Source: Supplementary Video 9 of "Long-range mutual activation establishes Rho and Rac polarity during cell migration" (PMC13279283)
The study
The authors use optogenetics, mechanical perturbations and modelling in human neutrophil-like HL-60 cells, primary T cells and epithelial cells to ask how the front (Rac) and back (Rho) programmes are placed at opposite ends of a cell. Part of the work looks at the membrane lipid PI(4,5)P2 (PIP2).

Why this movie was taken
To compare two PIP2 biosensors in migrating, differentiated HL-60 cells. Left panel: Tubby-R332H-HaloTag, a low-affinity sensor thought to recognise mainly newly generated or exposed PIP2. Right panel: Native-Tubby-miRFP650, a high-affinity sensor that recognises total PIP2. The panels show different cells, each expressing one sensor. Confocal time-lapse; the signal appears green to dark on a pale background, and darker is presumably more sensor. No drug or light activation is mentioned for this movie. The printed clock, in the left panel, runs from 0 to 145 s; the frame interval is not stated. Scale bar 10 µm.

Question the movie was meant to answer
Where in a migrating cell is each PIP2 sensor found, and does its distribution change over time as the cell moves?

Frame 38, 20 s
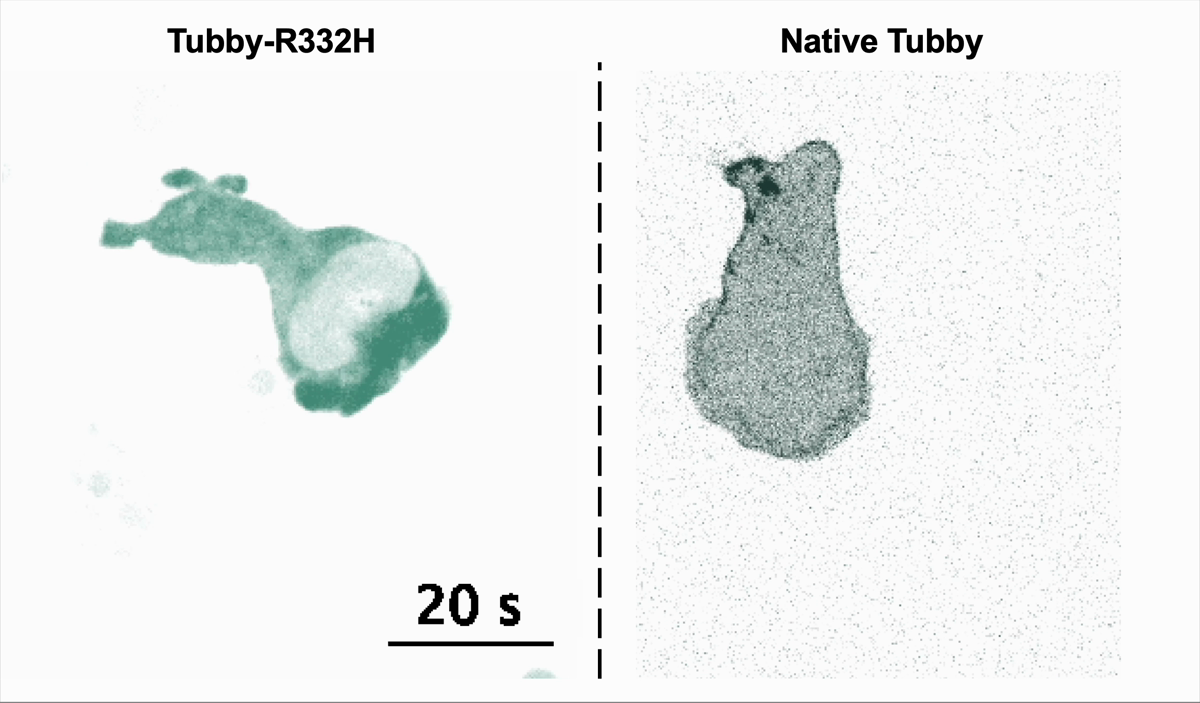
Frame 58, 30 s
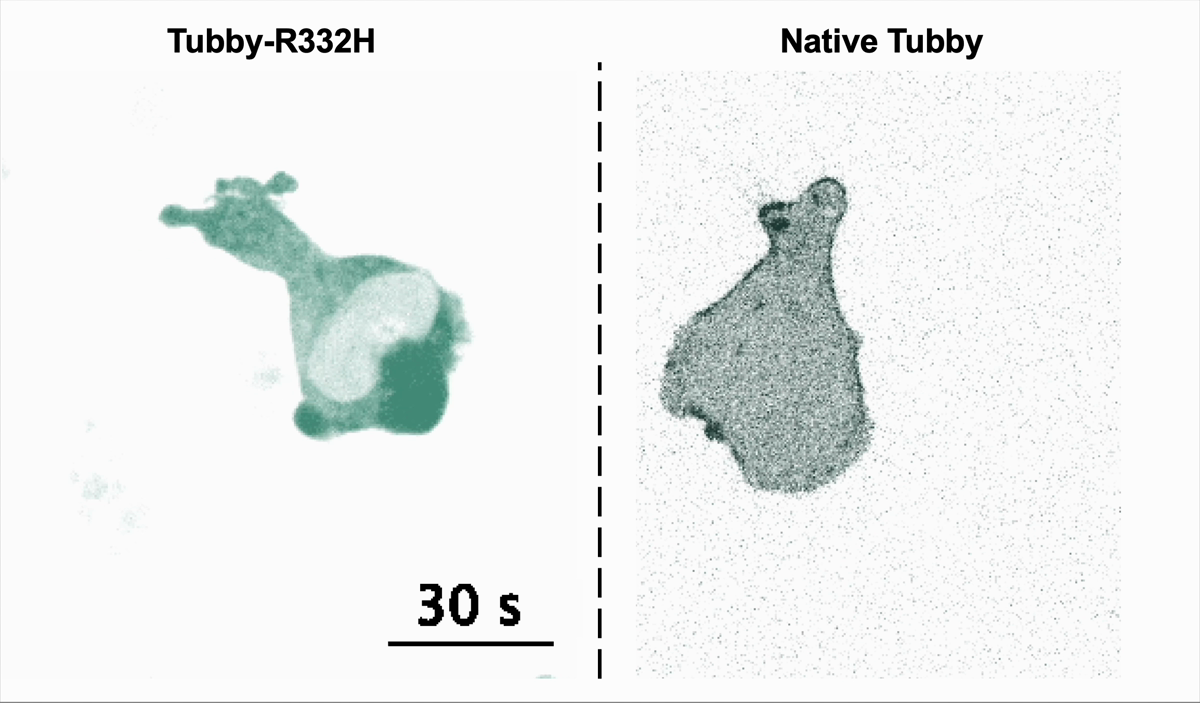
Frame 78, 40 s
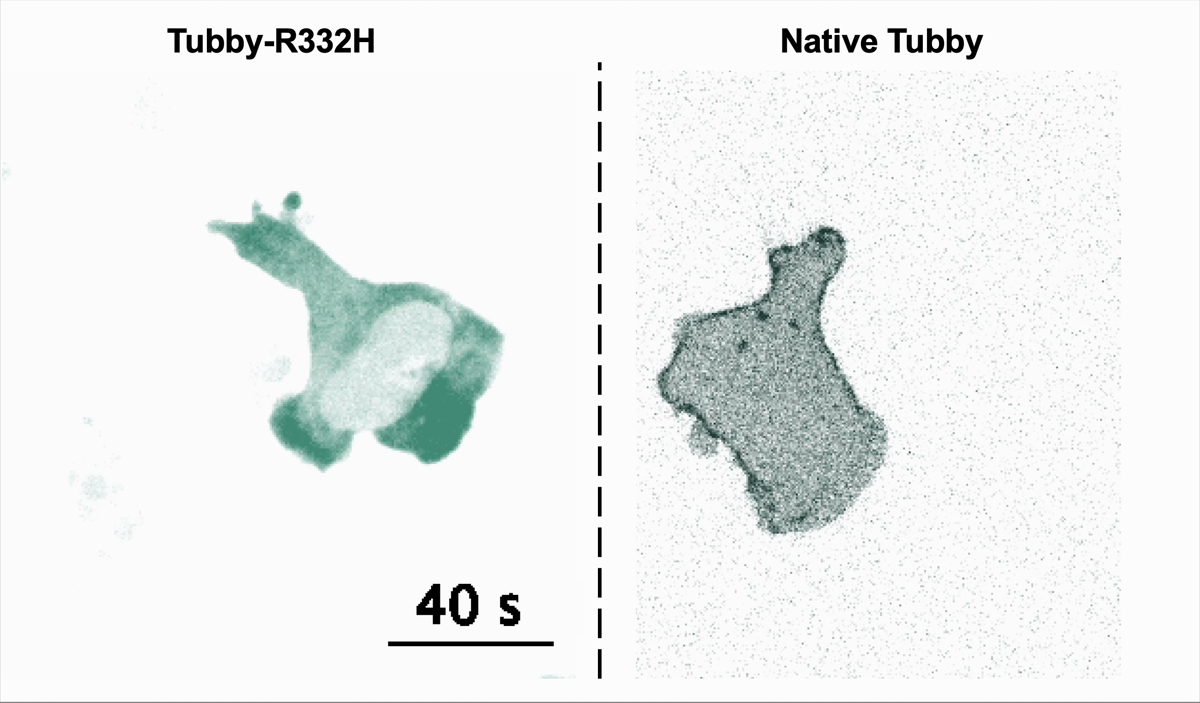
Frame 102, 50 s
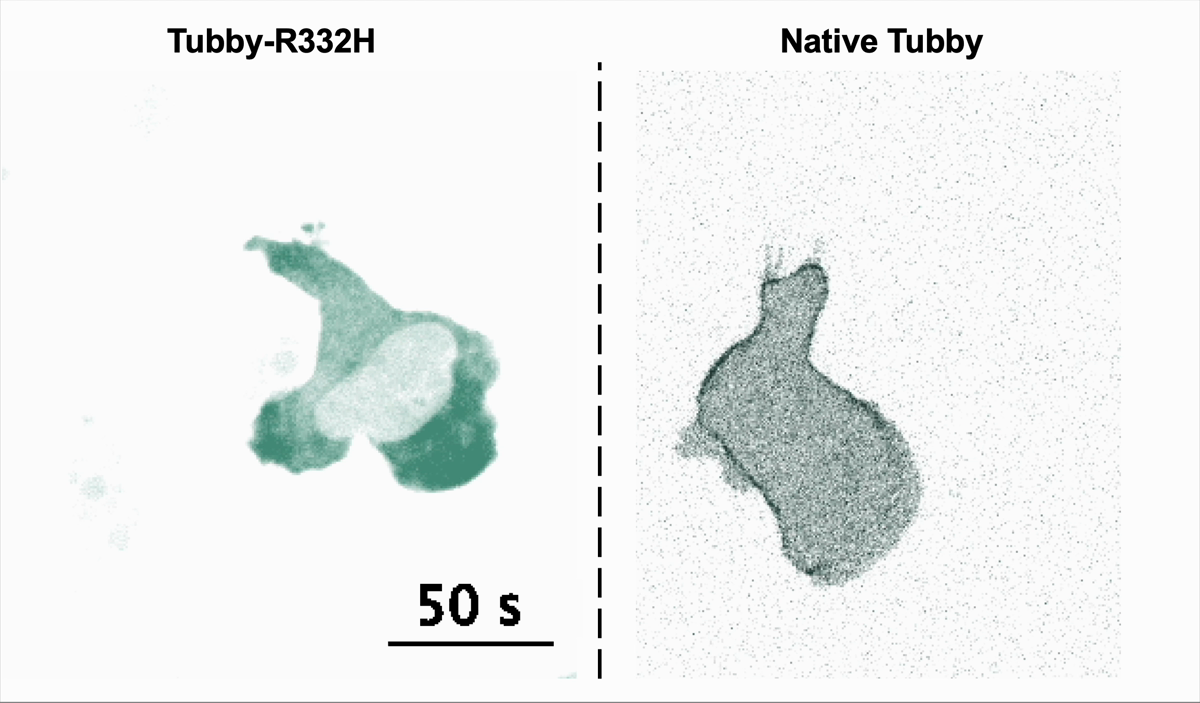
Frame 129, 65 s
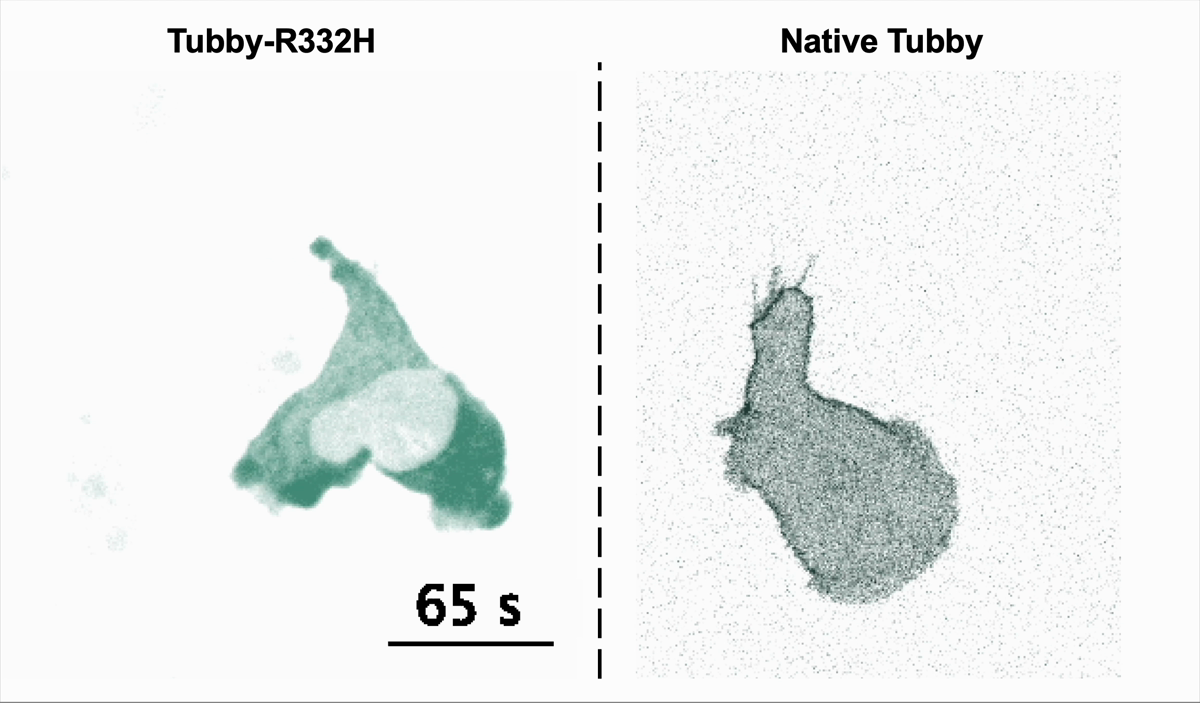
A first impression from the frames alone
PIP2-rich patches and lines repeatedly become the site of the next protrusion. Seen: dense sensor builds at the notch by 30-35 s, and a pale protrusion emerges there at about 40 s. A dense flank line at 50-60 s is where the new lobe opens at 65-70 s. A ragged dense corner at 95 s is where a veil emerges at 100 s. The notes read high native Tubby as the mark of lost protrusion, but here it also precedes renewed protrusion nearby. Inference: a failed or contracted edge may store folded membrane or PIP2 substrate (for PI3K, or for actin regulators) and so prime the next front. Counterexample: the spiky flank patch at 70 s is smoothed away without a new front.

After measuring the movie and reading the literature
PIP2-dense edges mostly mark retraction, rarely new fronts
In one crawling neutrophil-like cell, patches rich in a PIP2 sensor form where the edge is pulling in, and about 15 of 20 were not followed by a new protrusion; the 5 that were are slightly more than matched edge sites would give, but a second cell shows no such excess, so priming is unproven.

A crawling neutrophil pulls in one part of its edge while pushing out another. The first reader saw dense native-Tubby patches (total PIP2) become the site of the next protrusion and proposed that a contracted edge stores membrane or PIP2 for the next front. The tests that could settle cause (many cells, a membrane dye, PIP3 and Rac channels, perturbation) cannot be run on these movies.

Of the three examples, one holds. At the notch, rim density rises from 1.1 to 2.0 times interior, and a pale veil emerges there two images later. At the lower-left corner a veil also follows dense rim, but all of the bottom edge was dense. The flank fails: the lobe opens 3-4 um from the dense line, which keeps moving inward.

The overall relation is the reverse of the claim. Density follows retraction (rho -0.48 with previous advance) and goes with non-advance next (rho -0.34); the densest tenth of the rim advances in 3.7% of cases against 18.9% overall. Of 20 patch tracks, 15 were followed by no new front, including the biggest, the collapsed upper-right front.

One result goes against this reading. Compared with less dense sites that had just moved the same way, patches were followed more often: 4 of 14 against 1.4 expected, and 5 of 7 against 1.5 when the tail is left out. The excess is not significant for patches quiet or retracting when first seen, 3 of 15 against 1.5, and most cases cluster within about 15 s. A partial correlation is likewise weakly positive, only in the second half, and nearly vanishes at short lags with mean density. In the only other native-Tubby cell, a round light-activated one, there is no excess: 2 of 19-20 against 2.3-3.6.

The most economical account is ordinary edge turnover: dense rim is retracted, steep, crumpled or back-state membrane, and some of it later protrudes. In HL-60 cells a losing front usually completes retraction before protruding again (PMC10150694). The source paper reports native Tubby at the rear and plots a flat trace at future bleb sites (Fig 5d-f). In Dictyostelium, PIP2 depletion increases protrusion (PMC8855053).

What is seen is an association in one crawling cell; what causes it is untested. A fair next test would match sites for past motion, curvature and position in many cells, with the sensor normalised to a membrane dye.

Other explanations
1. PIP2 or folded-membrane store primes the next front (first reader), ~13%. For: matched-patch excess in this cell, notch, positive partial correlation. Against: only 5 of 20 patches followed; not significant for patches quiet when first seen; absent in u1-14 and in Video 8; Fig 5d native Tubby is flat near 1.0 before blebbing. Needed tests, not possible here: many crawling cells, membrane dye, PIP3/Rac channels, perturbation.
2. Dense clump is already the nascent, crumpled ruffle or bleb (an early phase of the protrusion rather than a cause), ~17%. For: notch was already moving outward at u5-u7; the excess shrinks when only quiet patches are kept. Against: at the corner, rim at u15-u17 was retracting.
Contributors to why such rim looks dense, compatible with any of these: 
3. Optical geometry: steep body wall seen edge-on, veil thin beyond it. For: a straight line stays inside the outline as the veil spreads, u22-u27. Against: does not explain compact black clumps.
4. True back-state PIP2 enrichment. For: source linescan. Against: no membrane control.
5. Display artefact: repeated frames and clock offset alter timing only; clipping may flatten the darkest clumps. They do not create the events.

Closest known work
Nearest opened: PMC10150694 (passages): HL-60 losing fronts; 71% of cells reversed by light finish retracting before protruding again. Same sequence of full retraction then protrusion; measures Cdc42, actin and myosin, not PIP2. 
PMC13279283 (source; passages, Fig 5, ED Fig 6 opened): same sensor and rear enrichment; no time-resolved edge analysis in crawling cells.
PMC8855053 (passages opened): PIP2 as a back lipid in Dictyostelium with modest gradients; cites Miao 2017 that PIP2 depletion hyperactivates protrusion, opposite in direction to priming.
Abstract only: PMC6413885 (signalling/cytoskeletal waves), PMC4381785 (contraction-deformed membrane recruits ArhGAP44 and limits filopodia), PMC3914813 (lamellipodia repeatedly appear and retract all round).
Left as new: only the unreplicated excess of fronts at dense patches over past-motion-matched sites in one cell. Searches in checks found no paper testing this; they cover open PMC titles and abstracts only.

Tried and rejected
Treating all 288 frames as data: only 30 distinct images. Raw prediction of advance from density: opposite sign. Initiation-only test: no enrichment; the script stopped with an error at the 15 px threshold, so only 6 and 10 px are used. Flank line as birthplace of the lobe: rejected by position. Pooled patch-images (16 of 61, 26% vs 16%): replaced by tracks because repeats are not independent. Matched-patch tests: positive here, null in Video 8; several thresholds and exclusions were tried without correction, and tracks cluster in time, so p values are indicative only. Circular-shift nulls treat rim positions as exchangeable and intervals as independent. R332H cell not used as a control because its signal looks front-filled and cytosolic.

